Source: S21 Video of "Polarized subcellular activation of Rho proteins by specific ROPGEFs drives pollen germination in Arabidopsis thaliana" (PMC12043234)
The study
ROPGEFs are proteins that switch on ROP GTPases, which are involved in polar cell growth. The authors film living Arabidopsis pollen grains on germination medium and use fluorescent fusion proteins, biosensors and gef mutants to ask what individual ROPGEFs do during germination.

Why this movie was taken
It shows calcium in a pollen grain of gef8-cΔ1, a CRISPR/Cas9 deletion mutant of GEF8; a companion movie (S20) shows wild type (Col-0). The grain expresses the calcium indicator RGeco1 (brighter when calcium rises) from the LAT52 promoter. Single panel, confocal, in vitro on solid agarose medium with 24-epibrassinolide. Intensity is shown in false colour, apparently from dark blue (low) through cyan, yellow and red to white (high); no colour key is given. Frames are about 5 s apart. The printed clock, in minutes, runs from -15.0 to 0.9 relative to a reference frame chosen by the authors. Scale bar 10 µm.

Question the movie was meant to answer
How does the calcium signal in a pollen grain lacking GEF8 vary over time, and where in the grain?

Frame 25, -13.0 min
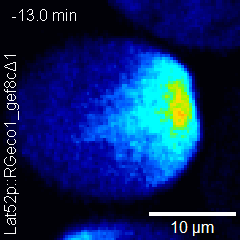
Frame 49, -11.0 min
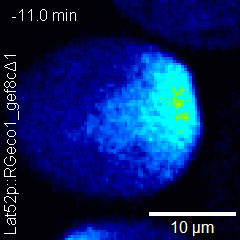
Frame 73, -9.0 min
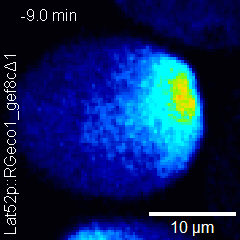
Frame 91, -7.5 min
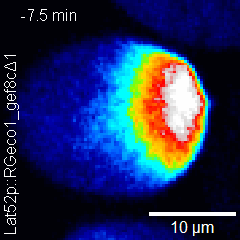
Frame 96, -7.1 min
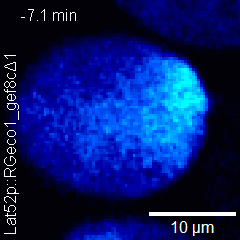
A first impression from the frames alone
The calcium focus seems to drift toward the final germination site before the surge, rather than being reset only by the lull. By eye, the centre of the subsurface maximum lies near mid-pole at -13.0 to -10.9, is shifted toward the future shoulder by -9.0 to -8.7, and is nearer still at -7.8. During the surge and the pulses at -6.8 and -6.4 it lies back behind the point; after the lull it returns under the shoulder. This revises the earlier note that placed the shift after the lull. Much of the roughly 2.5 µm displacement may have occurred beforehand, so the surge and point look like a detour from a slow search for a site. Lateral drift of a polarity cluster is known in other polarised cells such as yeast; its cause here is inference.

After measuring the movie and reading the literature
Calcium zone shifts sideways before the pollen surge
In one germinating pollen grain lacking GEF8, the centre of the high-calcium zone shifted about 1.5 micrometres towards the later tube exit in the five minutes before a large calcium surge, mostly because the far side of the zone faded.

A pollen grain must settle where its tube will break out. In this one grain lacking GEF8, calcium is already high beneath one pole fifteen minutes before the reference time. The question is whether that zone moves to the exit side early, or only after the calcium lull at about -6 min.

What cannot be tested comes first: there is no second gef8 calcium movie, no ROP or GEF label in this grain and only one optical plane. The count is 1 of 1 gef8 grain and 0 of 1 wild-type grain.

In this grain the shift begins early. With colours converted back to intensity, the centre of the zone lies at 12.15 µm on the vertical axis at first and at 10.47 µm just before the surge, a trend of 0.36 µm/min from -13 to -7.7. A change beginning near -12.8 fits far better than a fixed position. The grain moved 0.24 µm and turned less than 1°, and the same registration detected an imposed turn, leaving about 1.5 µm. After the surge the centre goes back (11.2 µm), and after the lull it sits at 9.4-9.65 µm, near the shoulder where the tube emerges. More than half of the move precedes the surge; the lull completes it. The first reader was right on this.

The form of the move speaks against a simple sliding spot. The upper edge advances 4-6° before the surge but ends where it began, while the lower edge retreats about 22°. The brightest point of averaged images hops near -9. A broad zone losing one flank explains the data nearly as well as a travelling cluster. 'Slow search' and 'detour' are untested.

Other movies give mixed support. Wild-type calcium (S20) wobbles by about half a micrometre with no sustained drift. Wild-type active ROP moves along the cortex (S18), GEF8 more faintly (S1), but the gef8 ROP sensor (S19) shows no steady drift. No genotype comparison is possible.

The source paper reports that GEF8/9/11 patches drift laterally to the final site, and Fig 4D shows a slanted ROP stripe. For calcium it counts elevations and plots a line through the site, which hides lateral motion. Another study describes calcium oscillations spreading towards the aperture before protrusion, and mobile polarity sites are established in yeast.

What is left as new is modest: in one grain without GEF8 the calcium zone also shifts sideways before germination. Next step: kymographs around the grain for the authors' seven gef8 and thirteen wild-type calcium recordings.

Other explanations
1) One-sided trimming of a fixed broad zone, with no moving cluster (0.4). For: net upper-edge change about zero while the lower edge retreats about 22° at both levels; late hop of the averaged peak. Against: before the surge the upper edge does advance about 4-6°, and the centroid trend begins near -12.8.
2) Change of cell shape, with the wall point bulging at about 10° from roughly -11, moving where the calcium-rich cytoplasm lies (0.1). For: same period. Against: the point is at y about 103 px and the focus moves past it to about 90.
3) Grain motion: in-plane motion largely excluded. Roll about the long axis or slow focus change cannot be excluded in one optical plane (0.05).
4) Decoding, saturation or brightness effect: very unlikely. Plateau and threshold changes do not remove it; raw position and brightness correlate -0.5 before the surge, but only 0.15 after removing trends.
'Detour': the focus goes back about 0.7 µm to behind the point, then returns; whether this is a detour or an independent event at a weak wall spot cannot be told.

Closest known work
Nearest: PMC12043234 (source, opened): GEF8/9/11 patches drift laterally to the final site. Same: micrometre-scale lateral motion before germination. Differs: proteins, not calcium, and not in gef8.
PMC11136663 (opened): in wild-type pollen with GCaMP6 every 30 s, several large calcium oscillations 'gradually propagated towards the germination aperture' before protrusion. Same: calcium activity moves towards the exit site. Differs: passages read give no cortical tracking and no gef mutant.
PMC5225640 (opened): SEC3A moves to the future site and oscillates there; cites a calcium gradient beneath it; no lateral drift in passages read.
PMC4404733 (opened): live imaging of polarisation before germination; no lateral calcium drift in passages read.
PMC9027094 (opened): yeast polarity sites appear, move and vanish in an 'indecisive' period before commitment.
Left as new: a tracked lateral shift of the calcium zone before germination, in one grain without GEF8.

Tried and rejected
In-plane rotation or translation as the cause: rejected by registration with a positive control. Post-lull registration is unreliable because the dimmer grain has a biased outline (rotation estimates 2-7°), so the total is less certain than the pre-surge part.
Two competing lobes at about 8° and 30°: suggested by the shallow kymograph, but detrended intensities are not anticorrelated (0.78 deep, 0.07 shallow).
Peak position per time bin in the kymograph jumps between about 10° and 25° and does not show a smooth drift; the centroid does.
Dividing by the lull image gave similar peaks in most pre-surge bins (y 102 to 86 from -13.5 on) but a different one in the first (y 124), and was noisy elsewhere.
First tracking in S18/S19 caught the scale bar and was redone on a restricted arc. Late arc values of S1 are too weak to use.

